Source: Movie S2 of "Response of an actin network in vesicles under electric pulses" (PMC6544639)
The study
The authors build giant unilamellar vesicles (GUVs, cell-sized lipid bubbles), with or without a shell of actin filaments under the membrane, apply electric pulses, and test what the actin network does during electroporation. No living cells are used.

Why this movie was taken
It shows one actin-encapsulated GUV (DOPC membrane with an ionophore; rabbit muscle actin polymerised inside with magnesium) given a single 500 µs pulse of 130 V/mm. A separate movie shows an empty GUV under a 220 V/mm pulse. This is high-speed bright-field imaging (10,000–15,000 frames per second, 40x objective, 0.3 µm pixels), so there is no fluorescence and the actin itself is not displayed. The inside holds sucrose and the outside glucose, which gives the vesicle its optical contrast. Single panel, opening with a title card. Real duration 5.45 ms, slowed down 1300 times; no clock is mentioned, and the moment of the pulse is not stated. Scale bar 5 µm.

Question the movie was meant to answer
How do the shape, outline and contrast of an actin-containing vesicle behave during and after an electric pulse?

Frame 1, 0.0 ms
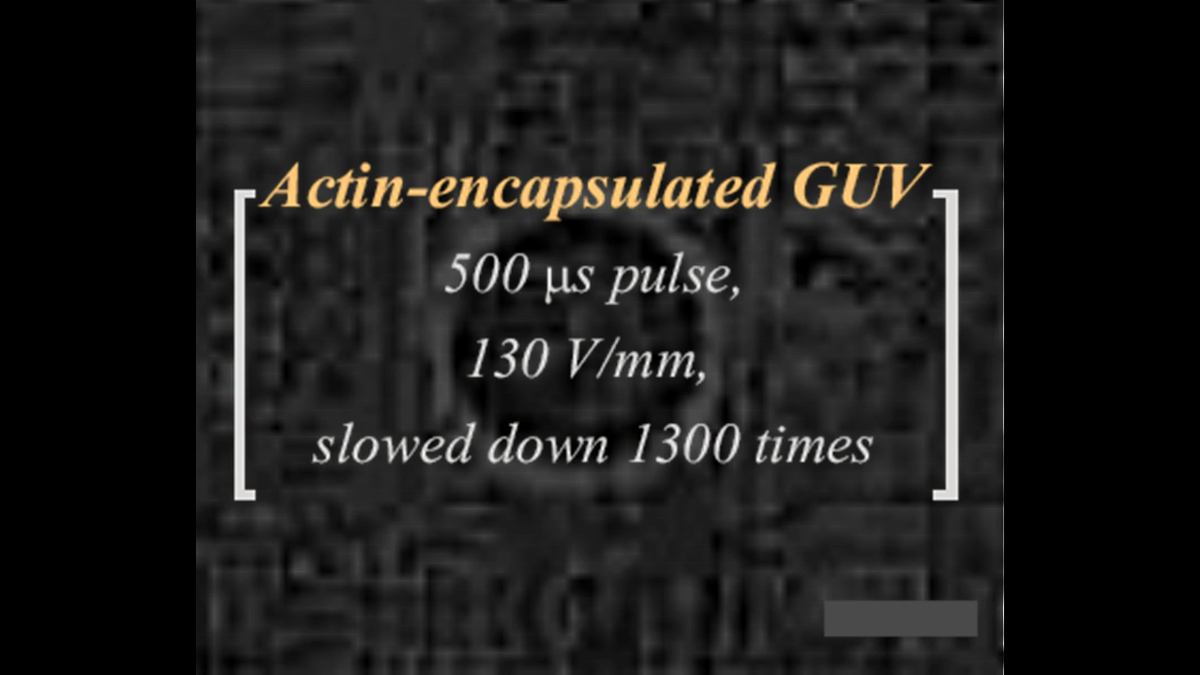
The system is a minimal cell model: a DOPC bilayer closed into a giant vesicle, with actin filaments inside that were polymerised when the ionophore let magnesium in and that form a shell beneath the membrane. The fluid bilayer resists stretching but bends easily, while the actin shell should add the shear stiffness that a cell cortex gives a living cell. There are no motors or living metabolism here, so any response must be passive.

During a pulse, ions pile up on both faces of the insulating bilayer, most strongly at the poles facing the electrodes. The resulting electrical stress can deform the vesicle, and in other work membranes typically porate above a transmembrane voltage of 0.2 to 1 V (PMC5859178). This vesicle is about 8 µm across by the scale bar, so 130 V/mm would induce at most roughly 0.8 V at the poles if charging completes, which falls inside that range. The experiment asks whether the actin-backed membrane deforms, porates or loses its sucrose–glucose contrast.

Behind the dimmed title card, the vesicle appears closed and nearly round, with a dark rim and faint halo, consistent with an intact membrane at rest. The actin itself is invisible in bright field, and nothing yet marks the pulse.

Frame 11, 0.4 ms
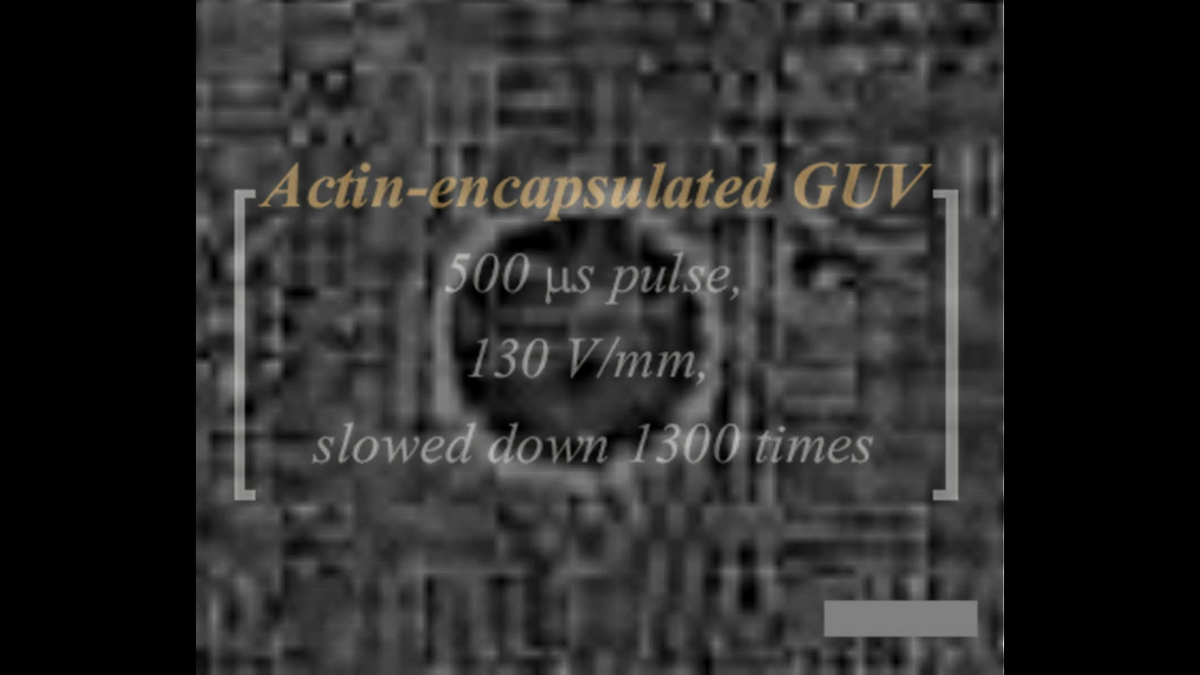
The vesicle shows no visible response over this interval. It stays closed and nearly circular, about 8 µm across in both directions, so neither an elongation along one axis nor a gap in its outline can be made out. Its interior remains darker than the surroundings inside a continuous bright halo, as expected for sucrose held inside glucose, although a few tenths of a millisecond are too short for sugar exchange to change that contrast. The apparent gain in contrast is only the title card fading, not a change in the membrane.

The round shape suggests a bilayer with little slack area, though an actin shell could also help hold it round, and this view cannot separate the two. The pulse may not have started yet. If it has, any deformation is still near or below the 0.3 µm pixel size, and nanometre-scale pores would be invisible here. This outline therefore serves as a provisional resting reference.

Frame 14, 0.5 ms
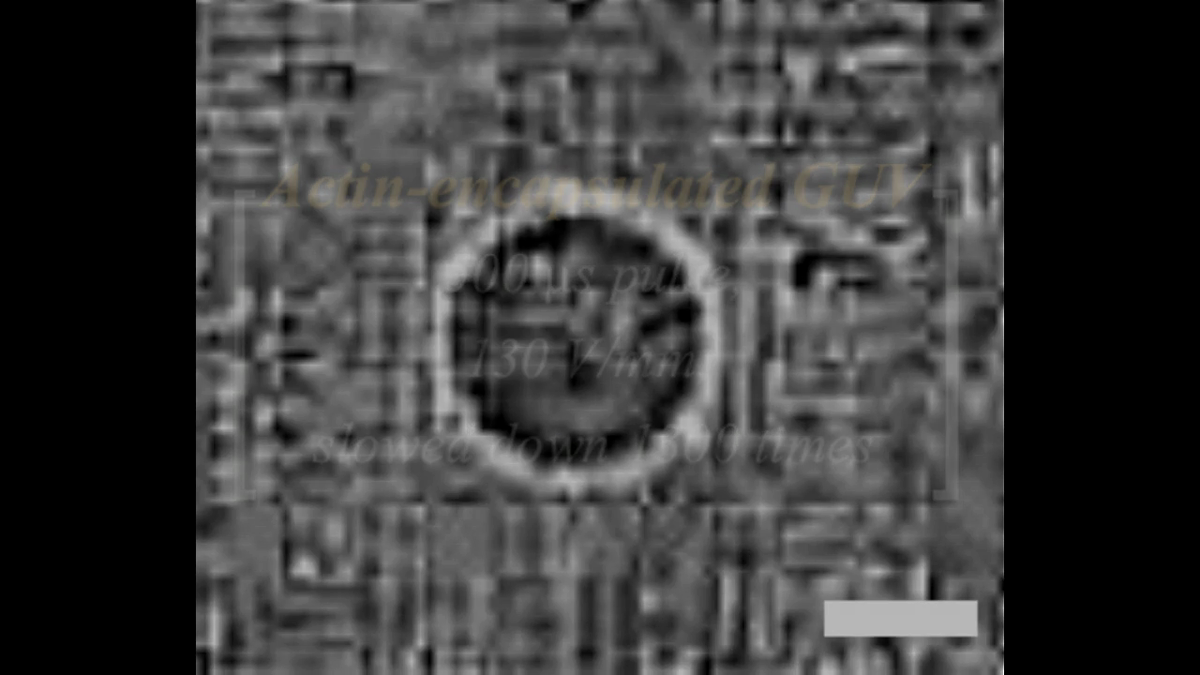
The vesicle still shows no electrical response. Its bilayer remains a closed, nearly circular outline about 8 µm across, with no lengthening toward either pole and no gap. The darker lumen and unbroken halo are consistent with sucrose still being held inside. The halo brightens along with the background and scale bar as the title fades, so this is not a change in the membrane. The mottling in the lumen is block-like, as it is outside the vesicle, and should not be read as actin filaments.

This stillness says little about the actin shell's stiffness, because the interval of about 0.1 ms covers only one or two camera exposures and may even be a single image held under the title. If the field were already on, a vesicle this size in a poorly conducting sugar solution would probably need tens of microseconds or more to charge its membrane, so the lack of deformation cannot show whether the pulse has begun.

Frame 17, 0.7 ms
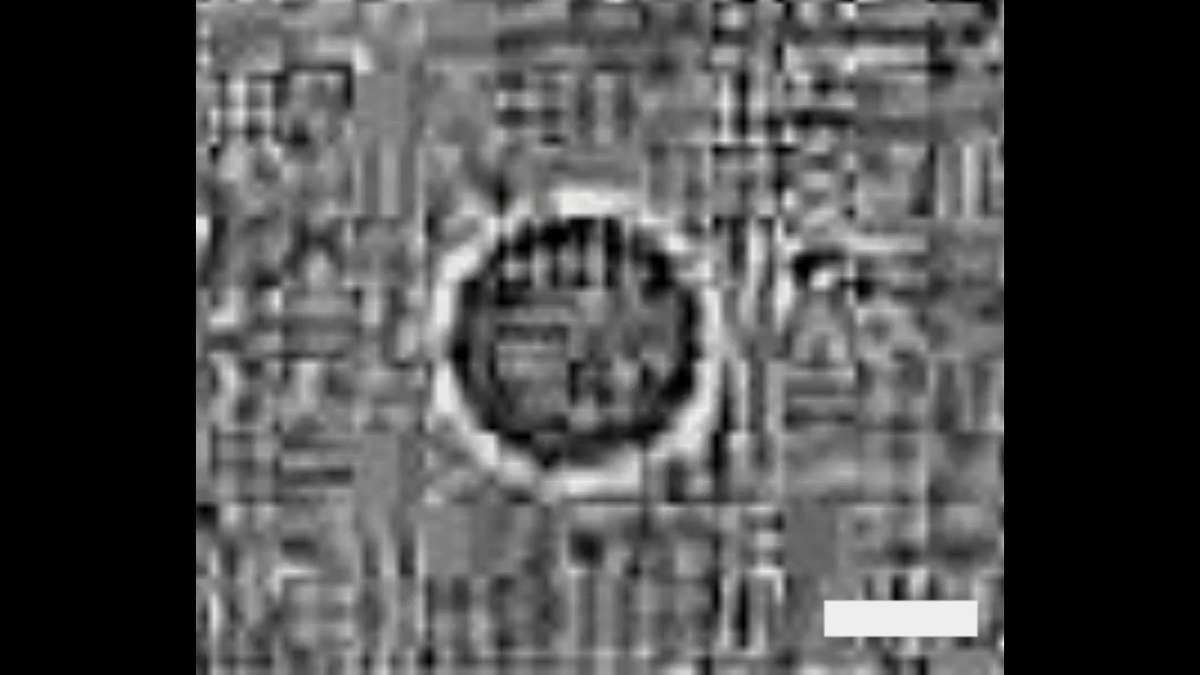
The vesicle still shows no resolvable response. Its dark inner edge stays closed and about 8 µm across in both directions, so neither the bilayer nor any actin shell beneath it has visibly stretched or buckled. The halo looks thinner at its upper shoulders, but the dark edge continues there and the breaks follow compression blocks, so they are not evidence of a pore.

With the title gone, the centre of the lumen looks only slightly darker than the medium, while the edge contrast remains strong. This is unlikely to be sugar leakage: even without a membrane, sucrose would take several milliseconds to diffuse out of a vesicle this size. Preserved contrast therefore argues against rupture and bulk outflow, but cannot exclude small pores. Whether the pulse has begun remains unknown, so the actin's mechanical role is still untested.

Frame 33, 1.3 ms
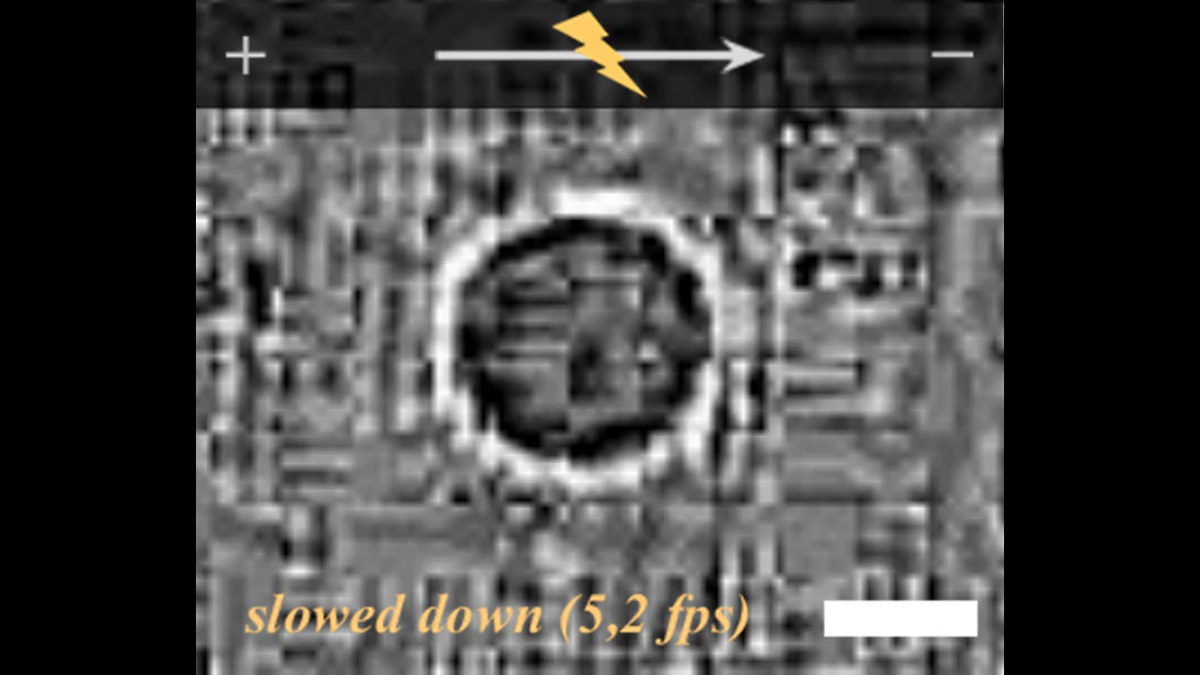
The vesicle now enters its pulse: the overlay marks the field as on, running from the anode-facing pole toward the cathode-facing one. The images before it, in which the vesicle neither moved nor departed from round by more than about 2%, therefore probably form a pre-pulse baseline. Ions should now be charging the bilayer, with field stress greatest at those two poles.

The vesicle already seems slightly stretched along the field. Its dark edge sits about 0.25 µm further out on the cathode-facing side while the anode-facing edge has hardly moved, giving a pole-to-pole length about 5% greater than the width. That exceeds the baseline scatter but is still only about one camera pixel in a single image, so it is a probable rather than a secure onset. Stretching this way is expected if the lumen conducts better than the medium, or once the membrane is fully charged. No gap or loss of overall contrast shows poration.

Up to here the image changes about every 0.1 ms, so a 500 µs pulse should span about five images. Playback is slowed further from this point, so the labels begin to run ahead of vesicle time. Whether actin is resisting, or charging is incomplete, remains open.

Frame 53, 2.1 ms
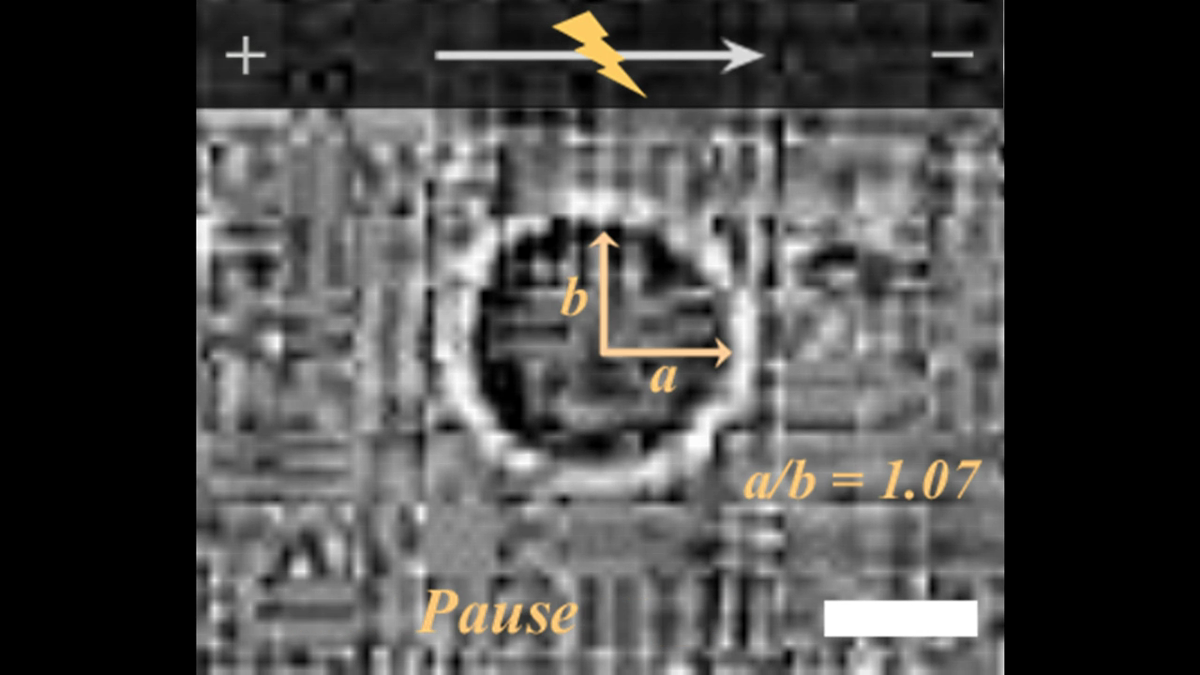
The vesicle is now stretched slightly along the field: the authors mark a/b = 1.07, with the long axis pointing at the electrodes. Field stress pulling on the poles explains this direction, either because the lumen conducts better than the medium or because the membrane is fully charged. The difference in diameters is only about 0.5 µm, or two camera pixels, and the stretch has grown little since the field marking first appeared, so most of it probably arose within about 0.1 ms.

The larger change is movement. Over the three new images since the previous note the vesicle shifts about another 0.5 µm toward the cathode, for a total near 0.7 µm from its resting place. A refractile fleck just beyond the cathode-facing pole moves the same way by about 0.5 µm in all, while a speck on the anode side stays put. The vesicle is therefore not moving alone, so fluid carrying both, such as electroosmotic flow, is at least as plausible as electrophoresis of the vesicle. That speck could be dirt in the optics, so stage movement is not fully excluded.

For a nearly round vesicle, this elongation needs only about 0.1% extra area, which smoothing of membrane undulations could supply. Actin may be limiting it, but so could a taut bilayer. No large pore or contrast loss is visible. The image is held for the pause, so the labels now run well ahead of vesicle time.

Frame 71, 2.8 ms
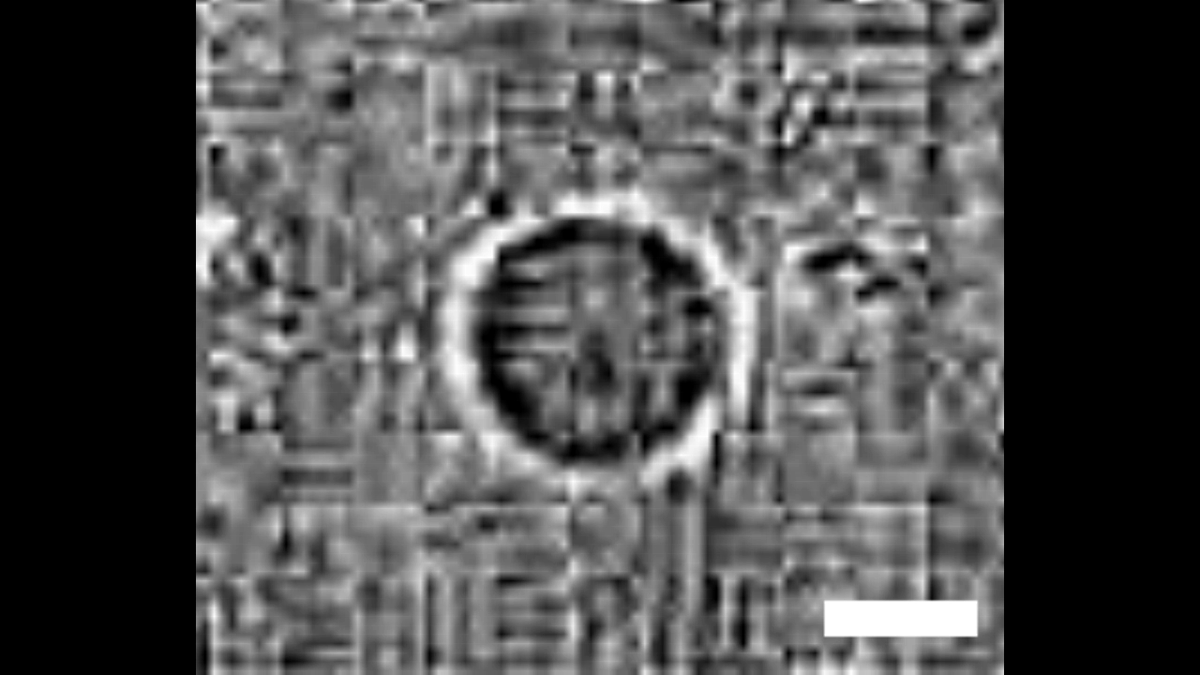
The field marking has now gone, so the pulse has apparently ended, and the vesicle is probably starting to round up. Its pole-to-pole length now exceeds its width by about 4%, compared with 6 to 7% in the held image, so the stretch is smaller but not clearly gone; the change is less than a camera pixel. Only one new image appears in this interval, probably about 0.1 ms after the held one.

With no field, the charge on the bilayer drains and the poles are no longer pulled. Membrane tension then favours a sphere, and an elastic actin shell could add to the recoil, but a simple bilayer would also round up. One image cannot separate them.

The vesicle has stopped moving: it stays about 0.7 µm toward the cathode from its resting place, with no reversal yet. In such a viscous setting motion ends almost as soon as the force does, so the stop ties the drift to the field. The closed halo and persistent edge contrast show no large pore or bulk sucrose loss; smaller pores could have opened unseen.

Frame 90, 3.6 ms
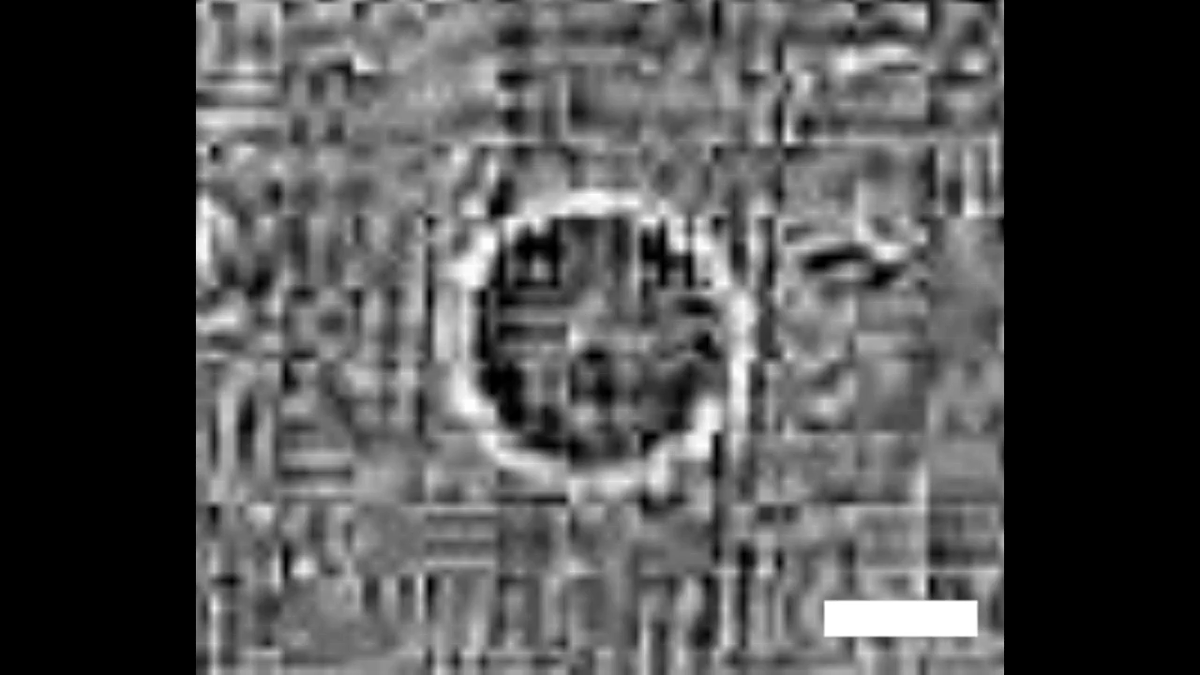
The vesicle settles after the pulse. The remaining few per cent of stretch fades from the dark inner edge within about three images, roughly 0.3 ms after the field, leaving it about 8 µm across along and across the former field axis. The bright halo still looks slightly longer along that axis, so whether recovery is complete depends on which border is followed. Flattened or broken stretches along the halo come and go from image to image and follow compression blocks, so they are not pores or buckles in the actin shell.

The cathodeward drift does not resume. By the end the vesicle may have begun to slip back toward the anode, by less than 0.1 µm, which is close to the measurement limit.

The rim stays clear at the anode-facing pole, the place where the companion empty vesicle, under a stronger 220 V/mm pulse, lost about two thirds of its edge contrast and took roughly 10 ms to regain most of it. In other empty phosphatidylcholine vesicles, visible pores of 0.5 to 5 µm last around 50 ms (PMC8188222). Nothing comparable appears here. Actin may help prevent them, but the pulse may simply have been too weak for this small vesicle.

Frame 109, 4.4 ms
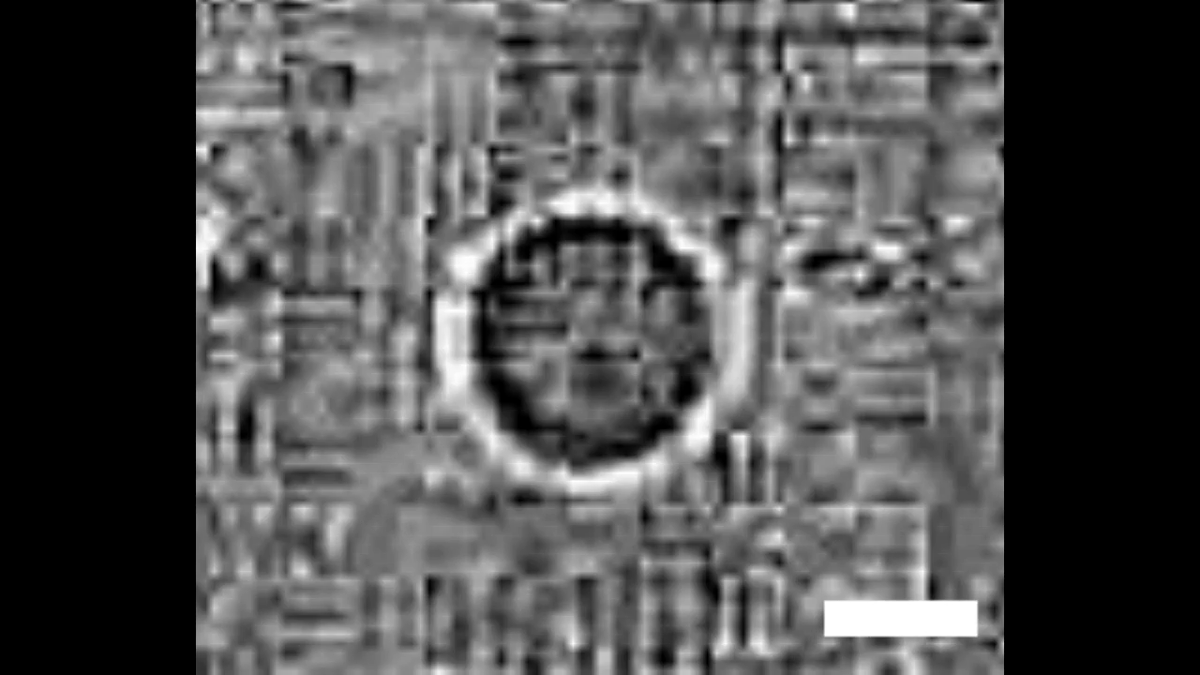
The vesicle now slides back toward the anode: its centre moves about 0.2 µm over the interval, recovering roughly a quarter of the 0.7 µm it was carried during the pulse. The dark edges at both poles take part. The fleck beyond the cathode-facing pole also lies nearer its starting place than just after the pulse, so the return is probably shared by the surrounding fluid or support rather than driven by the vesicle. With the field off, a relaxing pressure-driven backflow or an elastic tether could do this; the movie does not say which.

The dark edge also shortens along the former field axis, to about 4% less than the width. The halo gives only about a 1% decrease and still reads slightly long, so I would not call the vesicle flattened. A slow final part of the rounding-up is possible, at the scale of one camera pixel.

No gap opens. The halo looks broader at both poles and the rim contrast is somewhat weaker at the cathode-facing one, but parts of these edges snap to compression blocks. A lasting micrometre-wide pore is therefore unlikely, while smaller leaks remain possible.

A round outline does not show that the actin shell survived intact. Filaments could have broken or detached under the bilayer without showing in bright field, since membrane tension alone can keep a closed vesicle round.

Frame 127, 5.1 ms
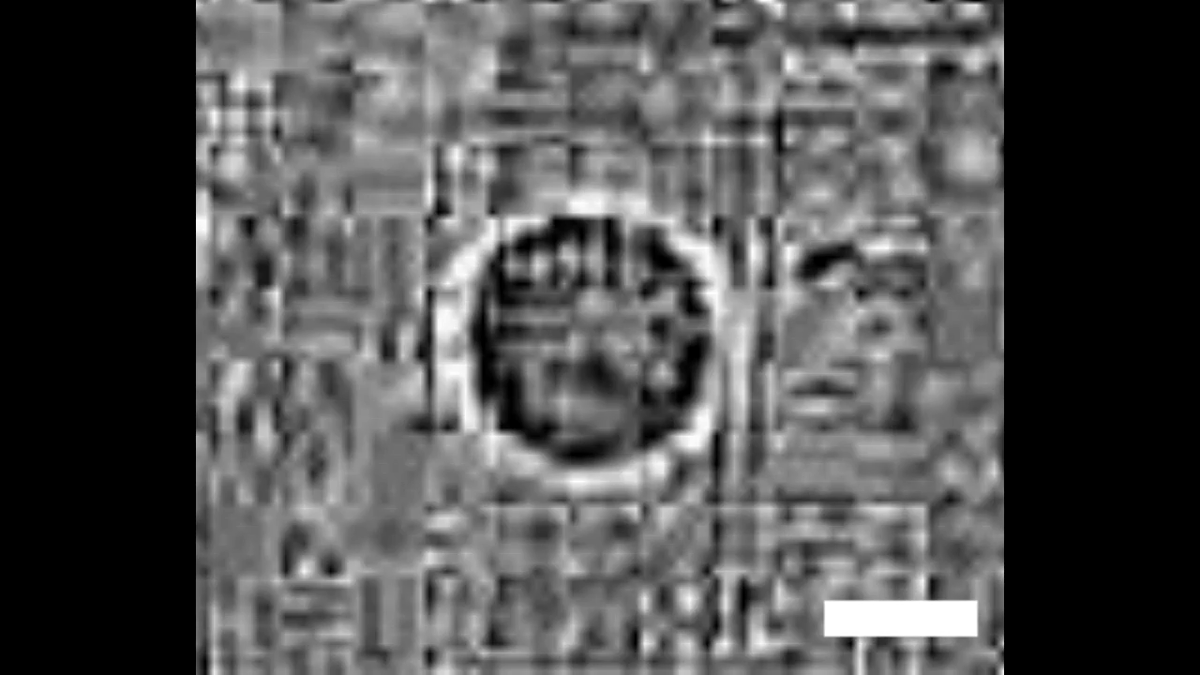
The vesicle approaches rest, still closed and about 8 µm across. Its return toward the anode slows to less than 0.1 µm over this interval and it sits about 0.4 µm cathodeward of its starting place, so a little under half of the pulse displacement has been recovered. Such a slowing return fits a relaxing flow or tether better than a steady background current. Its dark edge stays about 3 to 4% shorter along the former field axis than across it, without further change beyond the noise, while the halo remains nearly round.

Gaps in the dark edge near its upper side and toward neighbouring compression blocks change from image to image, so they are neither pores nor actin buckling. The bilayer has probably long since discharged, leaving no electrical stress to drive deformation.

Steady size sets only a loose limit on damage: one camera pixel of diameter is about 4%, or roughly 8% of membrane area and 11% of volume. Smaller losses could go unseen.

Overall, the vesicle has shown a slight, largely reversible stretch and no visible rupture. This fits an actin shell that limits deformation, but also a weakly stressed bare bilayer. The empty vesicle at 220 V/mm is not a matched control; separating the two needs vesicles of similar size and tension at equal field.

